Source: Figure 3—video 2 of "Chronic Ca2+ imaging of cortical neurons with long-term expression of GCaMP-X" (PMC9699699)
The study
The authors culture cortical neurons from newborn mice for weeks, make them express either the conventional calcium sensor GCaMP6m or a redesigned version, GCaMP6m-XC, and compare spontaneous calcium activity and cell shape over time. They also image both sensors in the cortex of living mice.

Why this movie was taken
It is one time point of the long-term culture series, day 17 in vitro (DIV 17), with the conventional sensor. Neurons received an AAV carrying GCaMP6m under the neuronal Syn promoter on day 0. GCaMP6m is green and brighter when calcium rises; the grey layer appears to be a transmitted-light image (not stated in the paper). Single panel, confocal, live-cell chamber at 37°C and 5% CO2, no stimulus described. The field is 631 × 631 µm (512 × 512 pixels). Playback is 60× real speed; imaging in this series was at 1–5 Hz, but the exact frame interval of this file is not given and no clock is printed.

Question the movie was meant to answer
What does spontaneous calcium activity look like in these neurons at DIV 17: which cells change, how often, for how long, and how are they timed relative to each other?

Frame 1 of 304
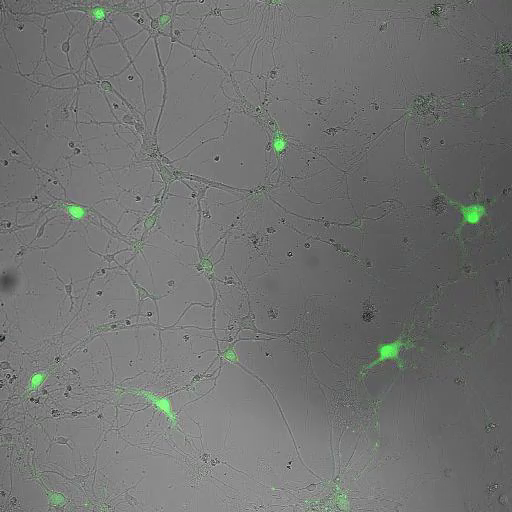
These are cortical neurons from newborn mice, grown for 17 days into a network whose axons and dendrites link cell bodies in bundles and meshes. In such cultures, neurons at this age usually have working synapses and fire spontaneously, often in shared bursts. Each burst opens voltage-gated calcium channels and NMDA receptors, and pumps and exchangers then clear the calcium over seconds. GCaMP6m brightens when calcium binds its calmodulin domain, so the movie will test which cells fire, how long their calcium stays raised, and whether they rise together. The sensor is also a possible disturbance: its calmodulin can interfere with L-type channels, and long expression has been linked to nuclear accumulation and neuronal damage.

At the start, about seven neurons have strongly fluorescent cell bodies, some with signal reaching into their proximal dendrites, while several others, including those along the central neurite tract, are faint. One frame cannot separate high calcium from high sensor expression, so these are only baselines. The brightest somata show no dark nucleus; the sensor may have entered it, though saturation or out-of-focus light could hide the boundary. Granular clumps among the neurites are probably remains of dead cells, but their cause is unknown.

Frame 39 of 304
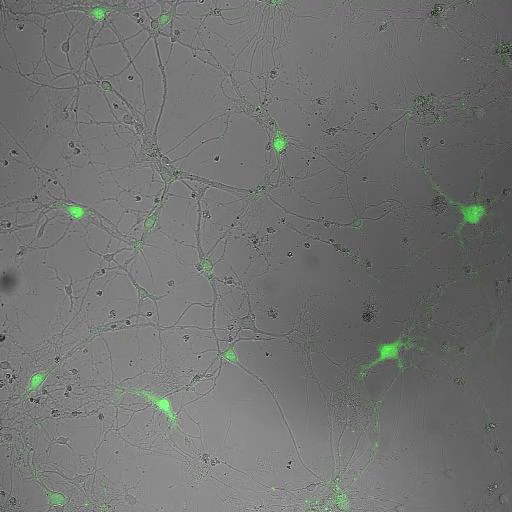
The neurons are coming down from raised calcium together, so the recording probably began in the tail of a shared burst whose onset was missed. The right-edge neuron shows it best: a compact round domain in its soma starts brighter than the surrounding cytoplasm, fades mostly by about frame 20, then merges into an even, lower plateau by about frame 34. That domain is probably the nucleus, which would support the suspicion that sensor has entered it. The nuclear envelope itself delays calcium little in hippocampal neurons (PMC1950097), so distance from the membrane pumps, or calcium held on abundant nuclear sensor, may explain the lag.

The lower-right, larger upper-left, lower-left, upper-central and left-of-tract neurons dim over the same frames, and the elongated lower one does so slightly. Bleaching may contribute, but a loss that levels off favours calcium clearance.

One neuron fires during this decline. The lower-central bright cell rises at frames 27-28 and is back near baseline within about ten frames, while the looped-neurite cell, the lower-right soma and the bottom clump rise only faintly. A few spikes in one neuron, with weak drive to its partners, would fit.

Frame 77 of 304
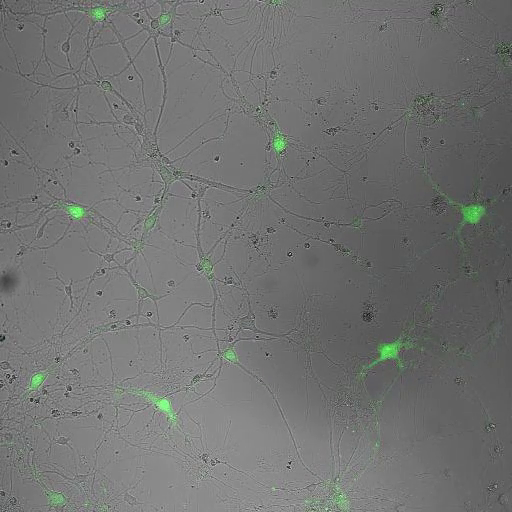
The network is in a quiet interval: most neurons stay at the levels they had reached after the earlier decay, and none shows a strong calcium rise. The right-edge neuron keeps its even, lower plateau, the lower-left and elongated lower neurons hold steady, and the left-of-tract neuron finishes its slow decline by about frame 45. This steadiness supports calcium clearance as the cause of the earlier dimming, because bleaching alone should have continued under the same illumination.

The pause is not complete silence. At frame 72 the looped-neurite cell and the round cell on the right side of the central tract brighten slightly together, then fade over a few frames. This is close to the limit of detection, but it could be a few spikes from shared input.

The bright, steady somata now look more like cells with high sensor levels, or lastingly raised calcium, than cells caught mid-burst; brightness alone cannot decide. If all acquired frames were kept, the interval lasts roughly 8-38 seconds at 1-5 Hz. Gaps between bursts are common in cortical cultures, where synaptic depression and slow potassium currents can delay the next one, but neither is measured here.

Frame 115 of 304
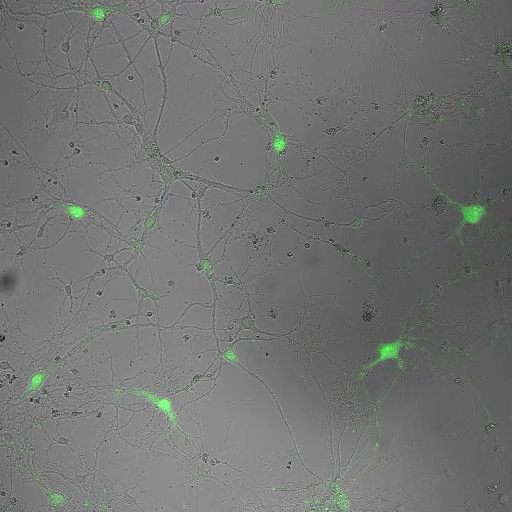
The network stays quiet: no cell body or proximal dendrite shows a calcium rise that stands out from frame-to-frame flicker. The neuron near the right edge remains on its even plateau, and the lower-left and elongated lower neurons keep both their brightness and their distribution of sensor between soma and dendrites. Faint cells along the central tract do not light up either, so no shared burst has recruited them.

Counting from the end of the earlier decay, the pause now spans roughly 15–76 seconds at 1–5 Hz, if no frames were dropped. Calcium entry and removal are therefore probably balanced in each soma. The unchanging brightness of the strongest cells fits high sensor expression or a steadily raised calcium level, and sensor saturation could hide small changes. Weak or very brief firing may also escape detection. Whether this pause is just a long interval between bursts or reflects impaired activity under GCaMP6m remains open.

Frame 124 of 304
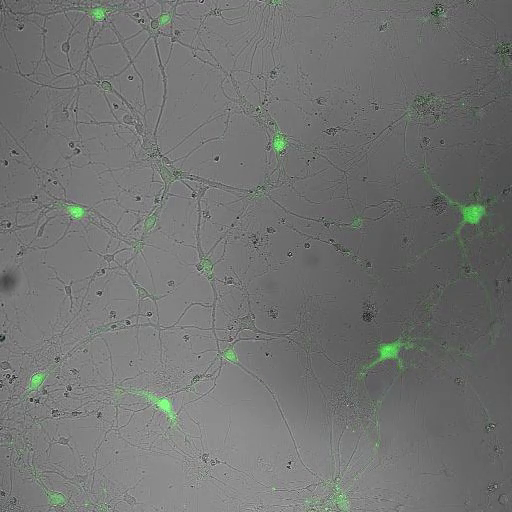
The quiet interval ends with calcium rises in a few cells rather than a network-wide burst. The small, previously faint neuron on a looped neurite to the left of the right-edge neuron brightens abruptly at frame 123, then loses about half of that rise by frame 124. This probably reflects a few spikes, after which clearance takes over.

At frame 124 two more neurons join. The smaller of the two upper-left neurons begins to brighten, and the right-edge neuron gains signal in its descending dendrites, where the main branch, its side branch and a thin distal process now stand out, and modestly in its soma. Calcium is probably entering through voltage-gated channels opened by backpropagating spikes, through NMDA receptors at active synapses, or both. Thin dendrites have much membrane for little volume, so their calcium rises quickly, while the bright soma has less room to brighten.

The lower-right neuron and most other bright neurons hold steady. Three onsets within two frames, in cells on both sides of the field, hint at shared synaptic input, but no connection is shown.

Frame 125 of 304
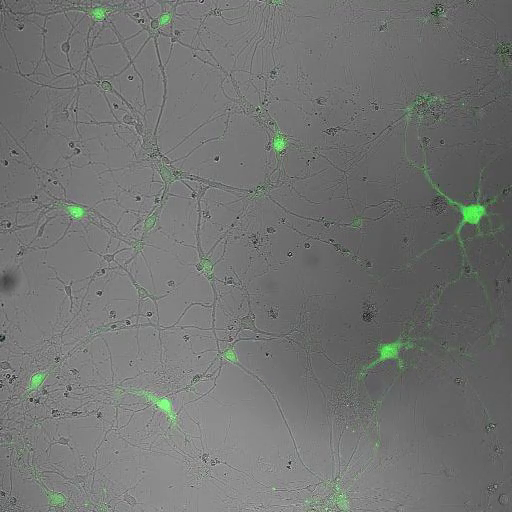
The right-edge neuron is now in a clear, cell-wide calcium rise, confirming the dendritic signal of the previous frame. Within one frame, its ascending dendrite brightens along its length and into both distal branches, while thin processes above and beside the soma appear and the descending dendrites strengthen. Such a rapid rise across the whole arbor favours a burst of action potentials backpropagating from the soma and opening voltage-gated calcium channels, with synaptic NMDA-receptor entry possibly adding to it. The soma also brightens, but it soon approaches the ceiling of the display.

The earlier start in the descending dendrites need not mean that they led: if the rise began partway through a line-by-line scan, the upper dendrites would show it only in the next frame. Neurites in the clump at the ascending branches' ends also brighten, but their parent cell is uncertain.

The smaller upper-left neuron peaks in the same frame, at about twice its resting signal, so the right-edge cell does not fire alone. The lower-right neuron and most other bright somata stay steady. This is a small co-active group, probably linked by shared input, and not a network-wide burst.

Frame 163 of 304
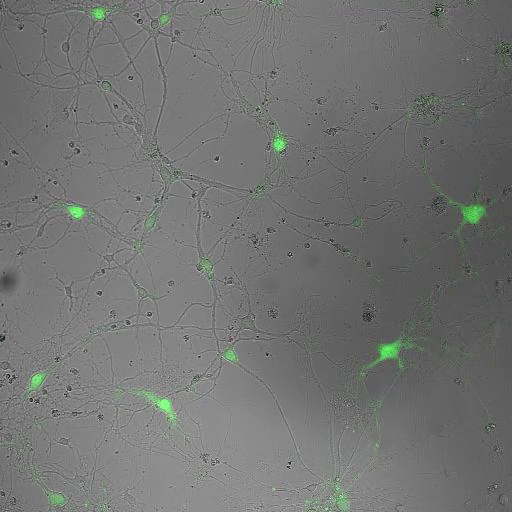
The right-edge neuron clears its calcium and returns to rest without firing another visible burst. Its dendrites lose most of their signal within about six frames (1-6 seconds at 1-5 Hz), whereas its soma declines more gradually. Thin dendrites have much membrane per volume, so pumps and exchangers empty them quickly. The soma, and probably the sensor in its nucleus, lags because calcium there is farther from the removing membrane; GCaMP6m's own slow unbinding also stretches the decay.

The neurites in the clump beyond the ascending dendrite fade in step with it, so they are probably its distal branches, though a co-active partner is possible.

The smaller upper-left neuron loses most of its rise by about frame 134. Its larger neighbour behaves differently: it brightens modestly at frame 126, one frame after the others peaked, and then sags only slowly, still a little above its earlier level at the end of this interval. Low, repeated firing or slow clearance from a sensor-rich soma could hold it there. The four onsets at frames 123-126 look like a small sequence of linked cells, probably sharing input, while most of the network stays quiet.

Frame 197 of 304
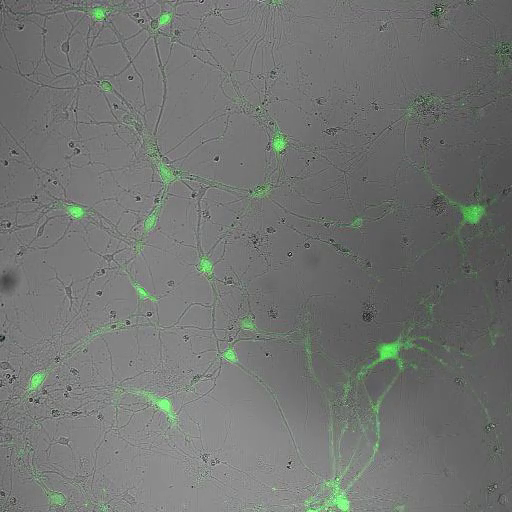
The network now fires its first complete shared burst in this recording. It begins in the faint cells: the central tract's middle cell starts to rise at frame 195, the tract's right-hand cell, the small neuron above the lower-central bright one, the looped-neurite cell and the bottom clump follow at 196, and by frame 197 the spindle-shaped cell, the lower-central bright cell and the smaller upper-left neuron have joined. The lower-right neuron is lighting its dendrites, while the right-edge neuron has not yet responded. Recurrent glutamatergic excitation probably spreads the firing; in rat cortical cultures, comparable oscillations need spikes, L-type channels and glutamate receptors (PMC3885603).

Smaller events came first. At frames 168-171 the small neuron above the lower-central bright one, that bright cell, the lower-right soma, the uppermost tract cell and the bottom clump rose together. This was a partial burst that died out, perhaps because inhibition or weak coupling stopped its spread. The larger upper-left neuron then fired strongly at frames 176-178, with the smaller one beside it, and was still clearing when the full burst began.

The dim cells had low resting calcium rather than too little sensor to report. Several constantly bright somata still barely change.

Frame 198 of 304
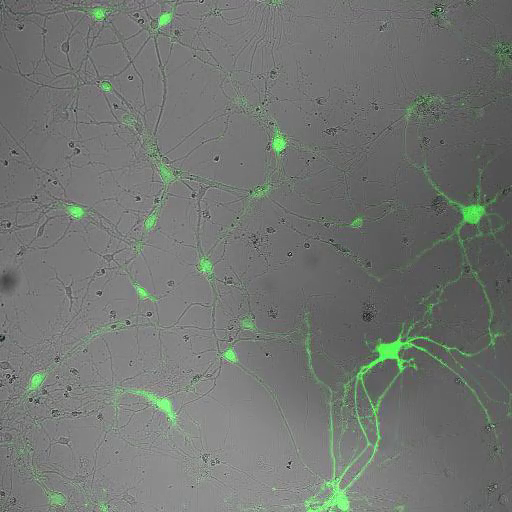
The shared burst has now recruited the lower-right neuron almost fully, and the right-edge neuron is just starting. Within one frame the lower-right soma and nearly all its visible dendrites brighten to about four-fifths of their peak, including short branches beside the soma and the long processes running toward the bottom clump. The right-edge neuron shows its first rise in the soma and in its ascending and descending arbors, which are still faint. Calcium diffusion is far too slow to cover these distances in one frame; propagating spikes opening calcium channels throughout the arbor, probably with NMDA-receptor entry, fit better.

Recruitment is uneven elsewhere. The uppermost tract cell and the looped-neurite cell roughly double their rise, the upper-central and elongated lower neurons begin to brighten, and the tract's middle and right-hand cells are already at their peak. Cells lying at the same height differ by a frame or more, so scan timing alone does not explain the lags, although compression blur may exaggerate the jump.

The two large arbors meet at their distal branches, a possible synaptic site but not a proven one. The clump beyond the ascending dendrite brightens with the right-edge cell again, strengthening their link.

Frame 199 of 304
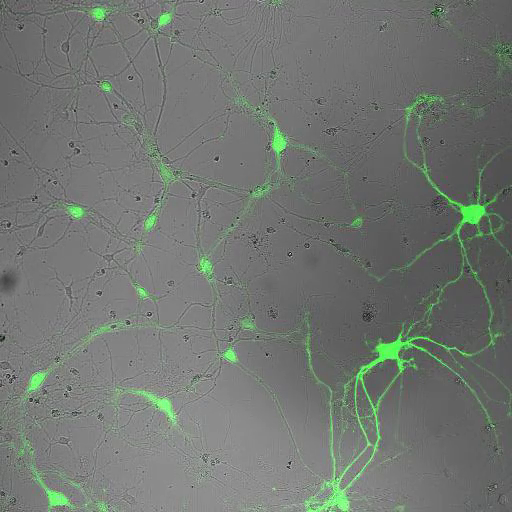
The shared burst is still recruiting neurons as it fills the right-edge cell. That neuron's calcium rise now covers its long descending branch and both ascending branches, which run continuously into the clump, so the responding neurites there are most likely its own distal dendrites.

The upper-central neuron brightens in its processes, including one descending toward the looped-neurite cell, and the lower-left neuron lights its long arching process. The neuron at the bottom-left margin joins strongly, from soma through ascending dendrite. These dendritic rises make nonparticipation, suggested earlier for some constantly bright somata, unlikely for the upper-central and lower-left cells; near-saturated somatic signal fits better. The larger upper-left soma begins to rise again from its earlier solo event.

The lower-right neuron was already bright and holds its level, while most central-tract cells gain little. The bottom-left cell's later rise, in a region scanned near the lower-right neuron's far dendrites, argues against scan timing alone. Four frames separate the first tract cell from this one, so recruitment probably travels through several synaptic steps, each cell firing once its own input is strong enough. The frame interval is too uncertain to give that spread in seconds.

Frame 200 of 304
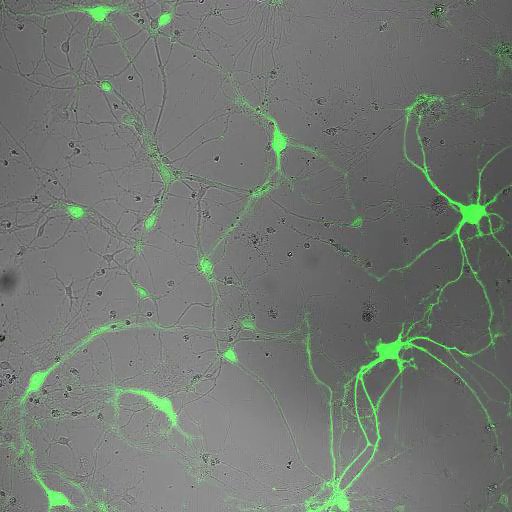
The shared burst is spreading through the strongly expressing neurons on the left, while the lower-right neuron holds its peak and the right-edge neuron goes on filling its dendrites. The elongated lower neuron, which began to brighten two frames ago, now lights clearly through its soma, its upper dendrite with the descending branch, and its opposite dendrite with that dendrite's fine tips. This shows it is excitable, so its earlier steadiness was probably silence or a signal near its ceiling rather than lost signalling.

The lower-left neuron strengthens in both its arching and descending processes, and the larger upper-left neuron lights its horizontal dendrites on both sides of the soma. Filling of both poles within one frame again fits spikes spreading from the soma.

These late cells lie near the top and bottom of the field, while the central-tract cells between them do not gain, so scan order is a poor explanation. The left-of-tract neuron has barely changed, so recruitment is not yet complete. Later synaptic drive is likely, but abundant sensor may also buffer calcium and slow its visible rise.

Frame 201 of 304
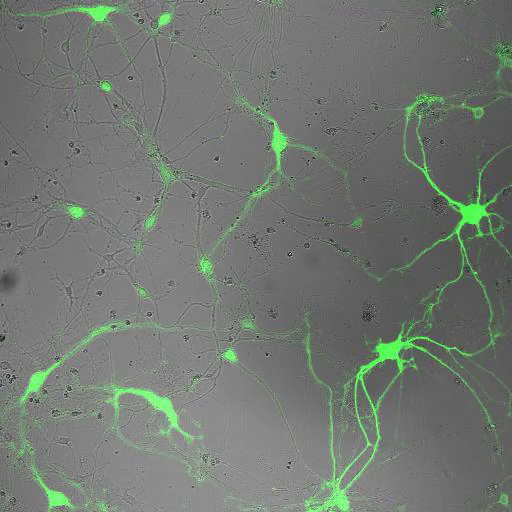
The shared burst is still recruiting at the right margin while it already runs down in some of the first cells. A small round neuron beside the clump above the right-edge cell appears almost from nothing, with processes running toward the clump and the margin. A soma beneath the debris-laden cluster above it brightens too, and the small neuron in the bottom-right corner, just visible one frame ago, strengthens. The small somata look like rings. Either calcium has risen in the cytoplasm but not yet in the nucleus, or the sensor is largely excluded from the nucleus, unlike in the uniformly filled bright somata. Their near-invisibility before fits low resting calcium, and probably modest expression.

The elongated lower neuron goes on filling its arbor: its descending branch is now continuous into a long, thin extension, and the opposite dendrite shows its forked tips and a side branch. The larger upper-left neuron's left dendrite also strengthens. Continued firing and slow GCaMP6m binding could both produce this growth.

The lower-right neuron holds level and the right-edge neuron's ascending dendrite reaches its peak, so calcium entry still matches clearance there. The spindle-shaped and looped-neurite cells have started to lose signal, so clearance is already winning in small, faint cells.

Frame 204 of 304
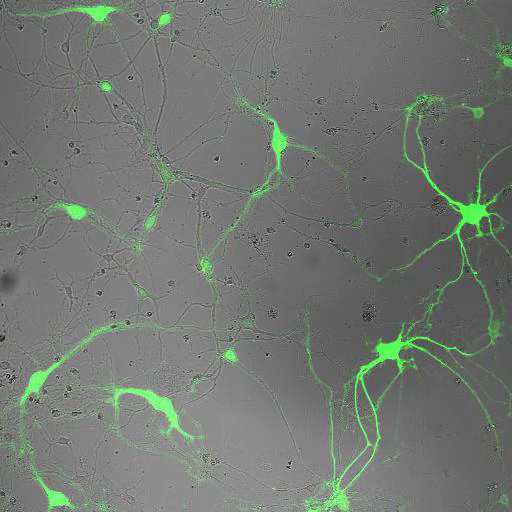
The shared burst is now running down in the faint neurons while still recruiting one last cell. The bright neuron left of the central tract, almost unchanged through frame 202, fires at frame 203: its soma swells in signal and its processes light on both sides, one set reaching the tract's lower end. It lags the first cells by about eight frames, fitting late synaptic drive, although a buffered, slow sensor response is possible.

Meanwhile the looped-neurite cell, the small neuron above the lower-central bright one, the spindle-shaped cell and the bottom-right corner neuron dim, so clearance now exceeds entry there. The large right-hand arbors hold, probably through longer firing, saturation or heavier calcium buffering by sensor.

The round neuron beside the upper-right clump loses signal in its processes while its ring-shaped soma fills in at frame 203. The soma under the cluster above it does the same. Calcium has probably reached their nuclei a frame or two after the cytoplasm, so sensor is likely present in the nucleus of these modestly expressing cells as well.

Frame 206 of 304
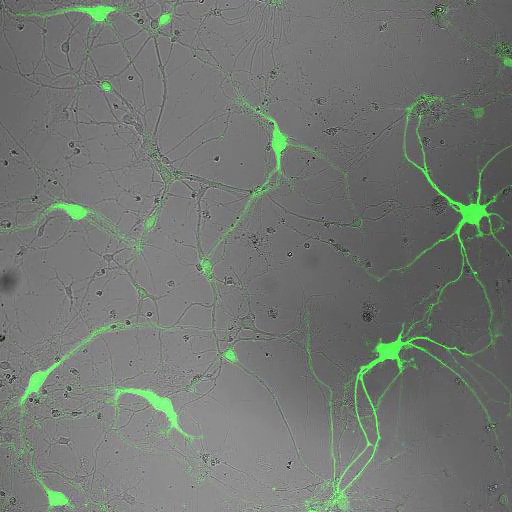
The shared burst is now ending in most neurons, as clearance overtakes calcium entry, first in the thinnest processes. Within two frames (about 0.4-2 seconds at 1-5 Hz), the elongated lower neuron loses signal in its long descending extension and far dendritic tips, the lower-left neuron's lower process fades, and the central tract and spindle-shaped cell dim further. Bright somata and thick proximal dendrites hardly change. Pumps and exchangers empty fine processes fastest, while near-saturated sensor may hide the start of decay in the somata.

The last-recruited neuron, left of the tract, runs against this trend: its outer dendrite doubles in signal, now continuous toward the left margin, and its soma stays near its maximum. It may still be firing, or its sensor may still be catching up with calcium that entered earlier.

The large right-hand neurons keep their main arbors bright, but the site where their distal branches meet and the clump beyond the ascending dendrite, past their peak since about frame 202, have lost close to half their rise. The round neuron beside that clump dims throughout, consistent with a brief response.

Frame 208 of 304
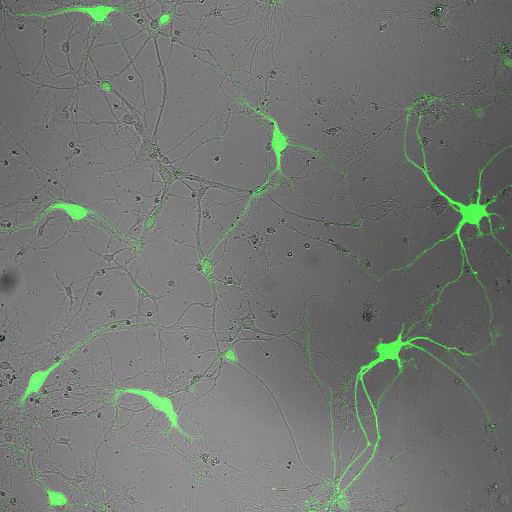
The shared burst's decay now reaches the large neurons too, with calcium leaving their fine distal branches well before their thick dendrites and somata. The right-edge neuron dims along its long descending branch and in the ascending tips at the clump. The lower-right neuron dims in its far side branches and in the long process running up from the bottom clump. The bottom-left neuron loses most of its ascending dendrite's signal, and the lower-left neuron's arching process dims along its length, as expected if firing has largely stopped and pumps and exchangers outpace entry. The step to the current frame looks larger than the one before, though compression may exaggerate it.

The last-recruited neuron, left of the tract, has stopped brightening: its soma and outer dendrite hold while its tract-side process weakens slightly, so it is probably at or just past its peak. The persistently bright somata cannot show whether their calcium is still high, because their sensor may be near saturation.

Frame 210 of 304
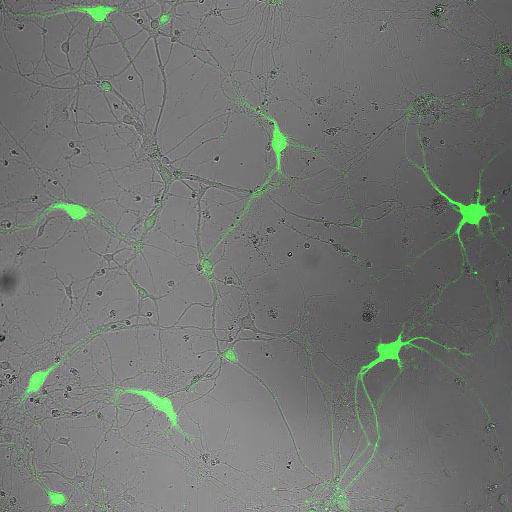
The right-edge neuron is now emptying most of its dendritic tree. Within two frames (about 0.4-2 seconds at 1-5 Hz), its descending branches, leftward dendrite and ascending tips fall to a quarter or less of their peak rise, while the soma and proximal trunks stay bright. After its earlier, smaller event the same arbor cleared in about six frames, starting at once. The plateau this time therefore probably reflects continued firing, with or without sensor saturation, rather than failing calcium removal.

The lower-right neuron clears at nearly the same pace: its thin side branches and the process reaching toward the lower-right margin fade, while its paired descending dendrites still hold about a third of their rise. Thicker dendrites, or slightly later firing, could explain the small difference.

The smaller upper-left soma dims too, as do the arching process of the lower-left neuron and the bottom-left soma. The last-recruited neuron keeps its outer dendrite bright while its tract-side process weakens, fitting its late start. No cell is newly recruited.

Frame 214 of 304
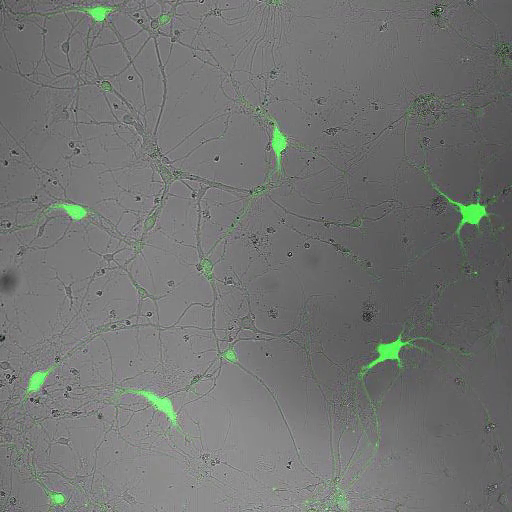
The burst is now in its late clearance phase, as the lower-right neuron empties the dendrites it had kept loaded. Over four frames (about 0.8-4 seconds at 1-5 Hz), its paired descending dendrites fade step by step to thin traces, and its rightward branches weaken, while the soma and thick proximal trunk stay bright. This smooth decline fits pumps and exchangers working after firing has largely stopped, filtered by GCaMP6m's slow calcium release.

The right-edge neuron's ascending and descending dendrites lose their remaining signal alongside it.

The last-recruited neuron, left of the tract, also dims in its outer dendrite, so it is past its peak. Its soma, and more clearly the bottom-left one, shows a brighter core inside a dimmer rim. That core is probably the nucleus holding calcium longer than the cytoplasm, again suggesting sensor inside it, although cell thickness could contribute. No new cell fires.

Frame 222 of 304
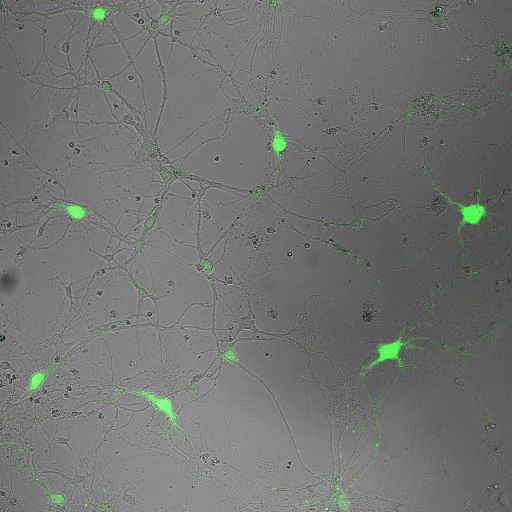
Clearance has now moved inward, from the distal arbors to the thick proximal dendrites and the somatic cytoplasm. Over eight frames (about 1.6-8 seconds at 1-5 Hz), the right-edge neuron's ascending and descending trunks thin out gradually, the lower-right neuron loses its rightward branch by about frame 218, and the upper-central neuron's tapering poles and the process running down to the tract fade. No cell fires again, so pumps and exchangers probably work against little new entry.

The larger upper-left, upper-central, left-of-tract and lower-left neurons each keep a bright, rounded core while the surrounding cytoplasm dims. Sensor probably fills their nuclei, where calcium may fall later. These cores are still at the ceiling of the display, however, so any early loss in them would be hidden, and greater thickness at the cell center could add to the contrast. The bottom-left soma is not at that ceiling and is a fairer test: its core, which stood out earlier, now dims throughout, as expected if its nucleus is clearing too.

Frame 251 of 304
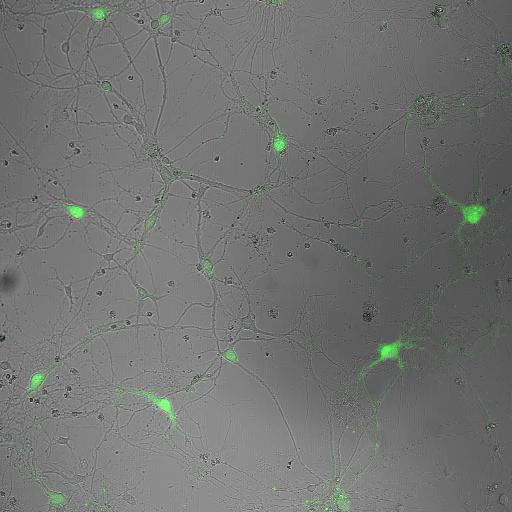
The large neurons are finishing clearance from the somatic cytoplasm, while their nuclei probably still hold calcium. In the right-edge neuron, the evenly bright soma separates by about frames 227-232 into a dimming cytoplasm and a compact, bright round domain. By about frame 250 the cytoplasm is back at its resting level, yet the domain is still raised, so it truly lags and is not just a thicker part of the cell. Since the nuclear envelope itself delays calcium little in hippocampal neurons (PMC1950097), binding to abundant nuclear sensor probably helps to hold it there. The lower-right neuron develops a similar core. The lower-left and left-of-tract neurons have also not quite reached their resting levels.

The right-edge cell's domain repeats the pattern seen as the movie opened. Most of the large neurons retrace their opening decline here, best matched at a delay of about 230-235 frames, which strengthens the view that recording began in the tail of a comparable shared burst. The two bursts were then about that far apart (roughly 46-235 seconds at 1-5 Hz). No neuron visibly fires again.

